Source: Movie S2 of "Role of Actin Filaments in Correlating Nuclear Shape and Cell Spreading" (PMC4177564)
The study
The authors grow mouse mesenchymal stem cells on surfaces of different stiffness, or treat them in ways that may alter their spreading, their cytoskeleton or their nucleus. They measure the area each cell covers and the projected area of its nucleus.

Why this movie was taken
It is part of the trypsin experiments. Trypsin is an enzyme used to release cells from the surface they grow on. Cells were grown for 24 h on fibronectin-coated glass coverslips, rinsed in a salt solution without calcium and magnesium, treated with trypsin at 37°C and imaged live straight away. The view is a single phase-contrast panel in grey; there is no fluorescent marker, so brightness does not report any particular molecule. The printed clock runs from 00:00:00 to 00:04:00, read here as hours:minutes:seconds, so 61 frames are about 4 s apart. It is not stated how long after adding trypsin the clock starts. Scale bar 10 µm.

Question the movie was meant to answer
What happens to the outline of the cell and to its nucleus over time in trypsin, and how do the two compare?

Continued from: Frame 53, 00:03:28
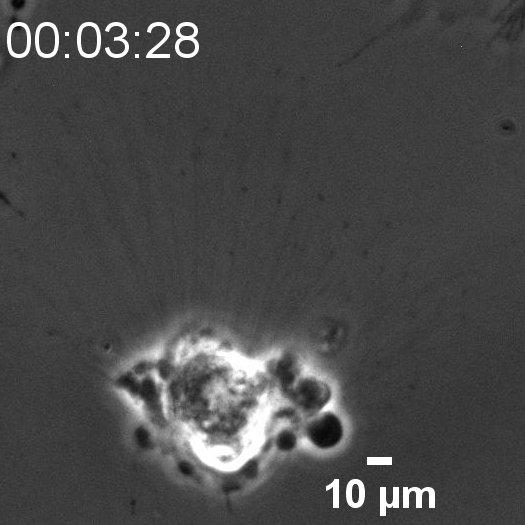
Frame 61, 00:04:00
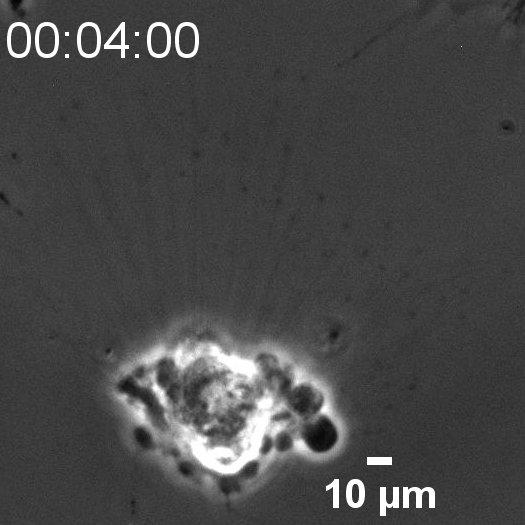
The cell ends the movie attached and still blebbing, with its contraction nearly stalled. The upper margin, core and lower rim move only about 1 µm in 32 s and the left corner about 2 µm, while the right process gathers slowly toward the body. Its mottled lump comes in about 3 µm and the large bleb about 2 µm, probably residual contraction against the last tethers.

The large bleb stays near 14 µm wide, so its growth has stopped without visible retraction. By 03:56 to 04:00 small rounded lobes fill the notch between the core and the right process, and another appears near the lower rim. Pressure is probably pushing out weakly supported membrane at new sites, though some lobes may be gathered cytoplasm moving into view.

Fluorescence at 03:52 gives a last view of the nucleus: chromatin still spans about 39 by 24 µm, about 720 µm², with the dent on its right, and has drifted only about 1 µm since 03:20. Nuclear area thus fell early, during the fast collapse, and then held from about 01:04 to 03:52 while the cell went on compacting; the nucleus remained elongated, not fully rounded.

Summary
A spread stem cell holds its shape by balancing cytoskeletal tension against adhesions. Here trypsin, probably helped by the calcium- and magnesium-free rinse, weakens the adhesions and tension draws the cell in. The cell starts broad and thin, covering very roughly 20,000 µm². Its upper and left sides yield first, from about 00:20. Between 00:44 and 00:52 one process recoils at up to 4 µm/s, probably releasing stored elastic tension, and its bulb is absorbed into the margin. By 01:24 cell area has fallen by 50-60%. Retraction then shifts to the right process, which peaks near 1.5 µm/s and slows to about 0.4 µm/s by 02:20, while cytoplasm heaps up around the nucleus. From 02:44 rounded lumps stand out at the periphery, and at least one swells like a bleb. At 04:00 the cell remains attached, compact but not spherical.

The nucleus is carried toward the remaining anchors within seconds of the collapse and shortens. Between 01:08 and 02:32 it also rotates and acquires a dent, without further loss of area.

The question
Both outlines shrink, but not in parallel. The cell loses about half its area by 01:04-01:24 and roughly 70-80% by 04:00. Chromatin, seen in occasional fluorescence frames, falls from about 850-960 µm² (47 by 25 µm) at 00:24-00:32 to about 710-745 µm² (37 by 25 µm) at 01:04-01:08, a loss of roughly a fifth to a quarter, nearly all in length. It then stays at about 705-730 µm² at 02:32, 03:20 and 03:52, still elongated, while the cell's area roughly halves again.

The nucleus therefore follows the cell during the fast collapse and then stops. Its dense bodies crowd together most between 00:40 and 01:00, within seconds of the margin's recoil. Later phase outlines of the nucleus are unreliable, because halo from the thick cell centre covers its ends. The exact loss depends on where the fluorescent edge is drawn, tilt is not excluded, and this is one cell.

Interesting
1. The nucleus stops shrinking by about 01:04 although the cell keeps compacting. It may have relaxed whatever stretch it stored, or the squeeze from the retracting boundary may have become too weak; in other cells nuclei freed from cytoskeletal stress keep elongated shapes (PMC8730821). I am fairly sure of the plateau and unsure of the cause. Confocal height and volume during trypsin, with and without LINC disruption, would separate these.

2. The cell retracts in two phases, a snap near 4 µm/s followed by a creep below 1 µm/s. Stored elasticity may drive the first, and myosin working against viscous drag and residual adhesions the second. In HeLa cells loosened enzymatically, rounding needs actomyosin remodelling and adhesions slip inward (PMC10165398). I am fairly sure of the speeds and unsure of the cause. Blebbistatin given just before trypsin, or laser cutting of stress fibres, would test it.

3. Rounded lumps appear mostly after the fast collapse, and one swells to about 14 µm between 03:04 and 03:28. Cortical pressure may be inflating spare membrane, though enzyme or ionic injury could contribute. That one bleb is likely; the other lumps are less certain. Live actin and membrane markers, myosin inhibition and a viability dye would separate these causes.

4. The nuclear dent is absent from the smooth oval at 01:08 and present at 02:32, 03:20 and 03:52, so a pre-existing notch is unlikely. Nuclei in rounded cells store excess lamina area in folds (PMC10308086), so the envelope may be folding here; a tilted view could look the same. Imaging labelled lamin before and during trypsin would decide.

